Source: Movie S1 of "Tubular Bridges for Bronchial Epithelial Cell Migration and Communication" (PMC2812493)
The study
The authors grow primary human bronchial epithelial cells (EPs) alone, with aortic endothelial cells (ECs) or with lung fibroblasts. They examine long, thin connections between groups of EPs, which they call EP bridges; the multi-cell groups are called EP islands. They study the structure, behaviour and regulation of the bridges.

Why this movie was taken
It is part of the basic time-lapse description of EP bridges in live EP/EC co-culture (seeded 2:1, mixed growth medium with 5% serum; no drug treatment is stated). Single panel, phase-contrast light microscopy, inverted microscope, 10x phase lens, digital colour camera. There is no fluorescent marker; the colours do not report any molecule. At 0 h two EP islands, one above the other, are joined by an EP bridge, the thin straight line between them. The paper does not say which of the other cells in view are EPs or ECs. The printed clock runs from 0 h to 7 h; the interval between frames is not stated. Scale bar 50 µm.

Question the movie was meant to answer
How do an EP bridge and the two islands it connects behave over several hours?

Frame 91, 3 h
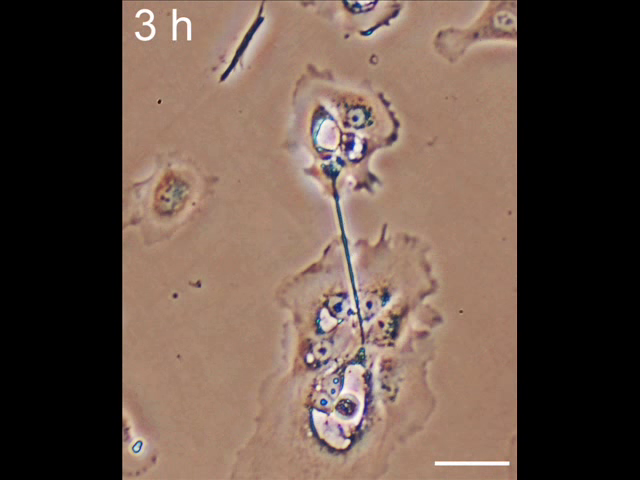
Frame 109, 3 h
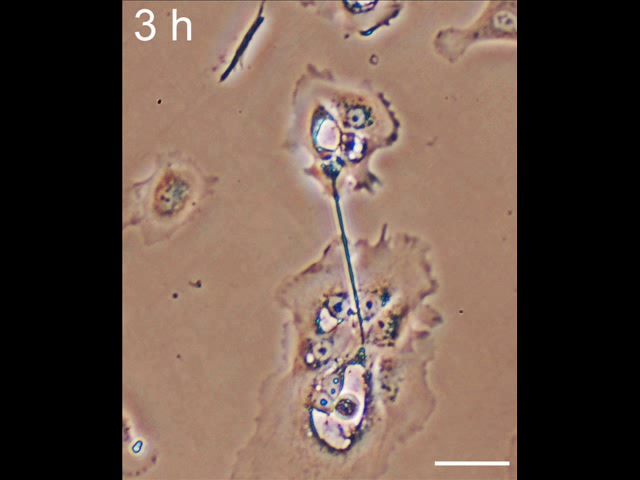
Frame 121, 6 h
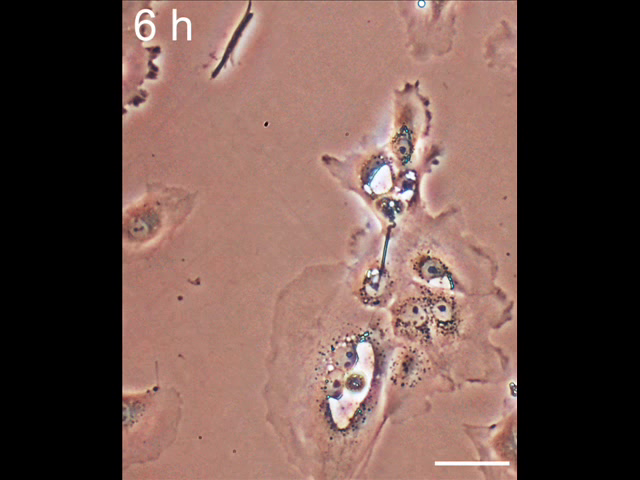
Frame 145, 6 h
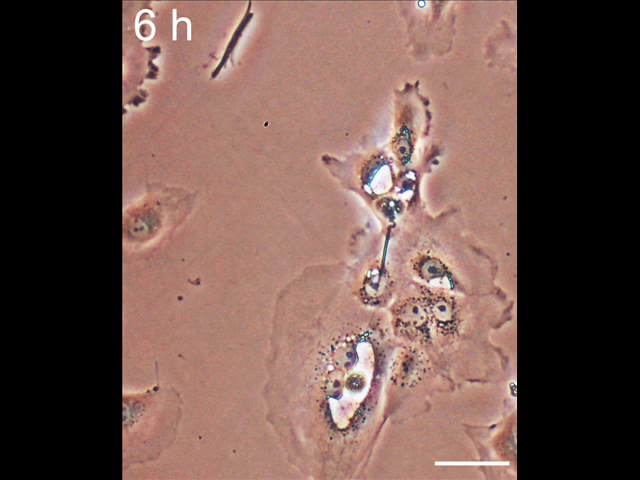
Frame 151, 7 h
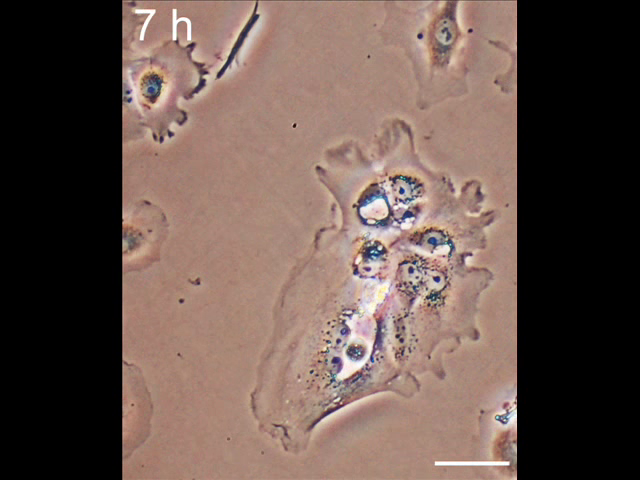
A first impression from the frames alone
The bridge appears to change its anchor cell without losing the island-to-island link. Frames: at 3 h the bridge crosses over other cells and ends at the granular cone of the giant-vacuole cell, thinning and bending slightly just before it. At 6 h a straight bridge of about 35 µm ends on a small vacuolated neighbour, and the old cone has no visible strand. Inference: the bridge may have necked and released at its weak lower end, then been caught by a cell it lay across. If so, the link belongs to the island rather than to a fixed pair of cells, and can be handed over as cells rearrange. Alternatives: the first bridge was lost and a new one was drawn out during the missing 4 and 5 h, or the small cell was misidentified. An intermediate in which the small cell was itself pulled along the bridge is also possible.

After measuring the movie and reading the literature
A cell bridge seems to change its anchor
In one movie, a thin bridge between two groups of airway cells ends on one cell at 3 h and on a smaller neighbour at 6 h, but no pictures exist between those times, so a hand-over of the same bridge was not seen and remains only the most likely of several readings.

The tests that would settle this cannot be run. No image exists between 3 and 6 h, the cells carry no labels, and there is one focal plane. What follows rests on one bridge and two photographs.

Two islands of bronchial epithelial cells are joined by a thin bridge that shortens as they merge. At 3 h the strand, about 107 µm long, ends at the cone of a giant-vacuole cell. At 6 h a strand of about 36 µm ends over the nucleus of a small vacuolated neighbour, about 67 µm from the body of the giant cell. Substrate marks and scale rule out drift or zoom, and six lower-island cells can be matched by hand. So the change of visible end-point is seen.

Several measurements go against the first reader's story of necking, release and capture. The 3 h foot is no thinner than mid-strand. Its bend is no greater than at other times. The small cell's nucleus lay about 28 µm to the side of the strand at 3 h. The absence of a strand to the giant cell at 6 h is also not clean: the gap shows no continuous line, but accepted strand ends at 2 h and 6 h are about as faint as parts of it.

Other movies give partial support. A complete hand-over appears in 0 of 5. In Movie S3 a straight bridge later bends where it lies over cells, with its end 36-56 px off the taut line by 5-9 h. The old end cell stays attached, however, and its movement could cause the bend. In Movie S5 the strand's load point appears to shift to a neighbour's edge while a tail shortens, but only by eye. In Movie S7 a bridge withdraws and is not caught.

The authors describe Movie S1 only as bridge shortening and island fusion. Fig S9 prints the bent part of S3 without comment. The nearest opened paper shows nanotubes forming stable anchors on micropillars (PMC5455910). What would be new is replacement of the end cell of an existing bridge.

I put a persistent bridge with a new end cell at about 42%. A foot already at the border of the two cells, a new bridge made in the unrecorded hours, and a strand passing over the small cell remain open. Cause and mechanism are untested. Imaging every minute or two with cell-specific membrane labels would decide.

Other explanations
1. Border rearrangement (about 20%): the 3 h foot already sat at a D/E boundary and D moved or rounded up around it. For: a bright boundary runs towards the foot and a pale gap precedes the E cone. Against: the 0-2 h foot merges with E granules. D borders cannot be traced.
2. First bridge lost, a new one drawn out at 4-5 h (about 20%). For: a bridge withdraws within 3 h in S7 and a strand draws out within 1-2 h in S4. Against: same upper cell, similar width, islands converging.
3. The strand only overlies D, or continues faintly or out of focus to E (about 12%). For: single focal plane; known strand ends are as faint as parts of the gap; bright unresolved patch between D and E at 7 h. Against: offsets in the gap are erratic, no line seen by eye.
4. Cell misidentified (about 6%). For: hand-matching across 3 h without labels. Against: six cells match six, vacuole patterns fit, E keeps its giant vacuole and two nuclei.
Drift, zoom or splice cannot make the position change. D being pulled along, or migrating on, the bridge cannot be separated from the best explanation or rival 1.

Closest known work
Nearest opened: PMC5455910 (passages). Mesenchymal stem-cell nanotubes touching silk micropillars form a stable wrapped anchor and turn there. Same: an intercellular strand gains an anchor where it meets something on its way. Differs: inert pillars, during extension, end cell not replaced. LEFT AS NEW, if real: replacement of the end cell of an existing bridge, from one bridge and unproven.
PMC9806176 (opened, passages): beads attached along urothelial nanotubes and pulled sideways give a sharp apex or a Y-branch. Same: lateral attachment can carry load. Differs: imposed by tweezers, no hand-over.
PMC2812493 (source, opened): same bridges, shortening and retraction; no anchor change discussed.
PMC13237313 (search abstract only): formation by protrusion or cell dislodgement, relevant to rival 2.
Nine searches of open papers' titles and abstracts found no hand-over of an epithelial bridge; this is a limited search.

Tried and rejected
Necking before release: not special, width like mid-strand. Bend before release: not special, similar at 0-2 h. Colour along the strand as a sign of lying on cells: the last tenth has lower blue-minus-red at 0, 1, 2 and 3 h alike, uninformative. Contrast as proof of no strand in the D-E gap: not decisive, as known strand ends are as faint. First S3 trace lost the strand; the minimal-path trace is unreliable at 0.5 and 2.5 h, residuals 1.2 and 2.1 px. S5 tail measurement crashed, so S5 is by eye only. No call was left to repeat it, open S6 or view more figures.

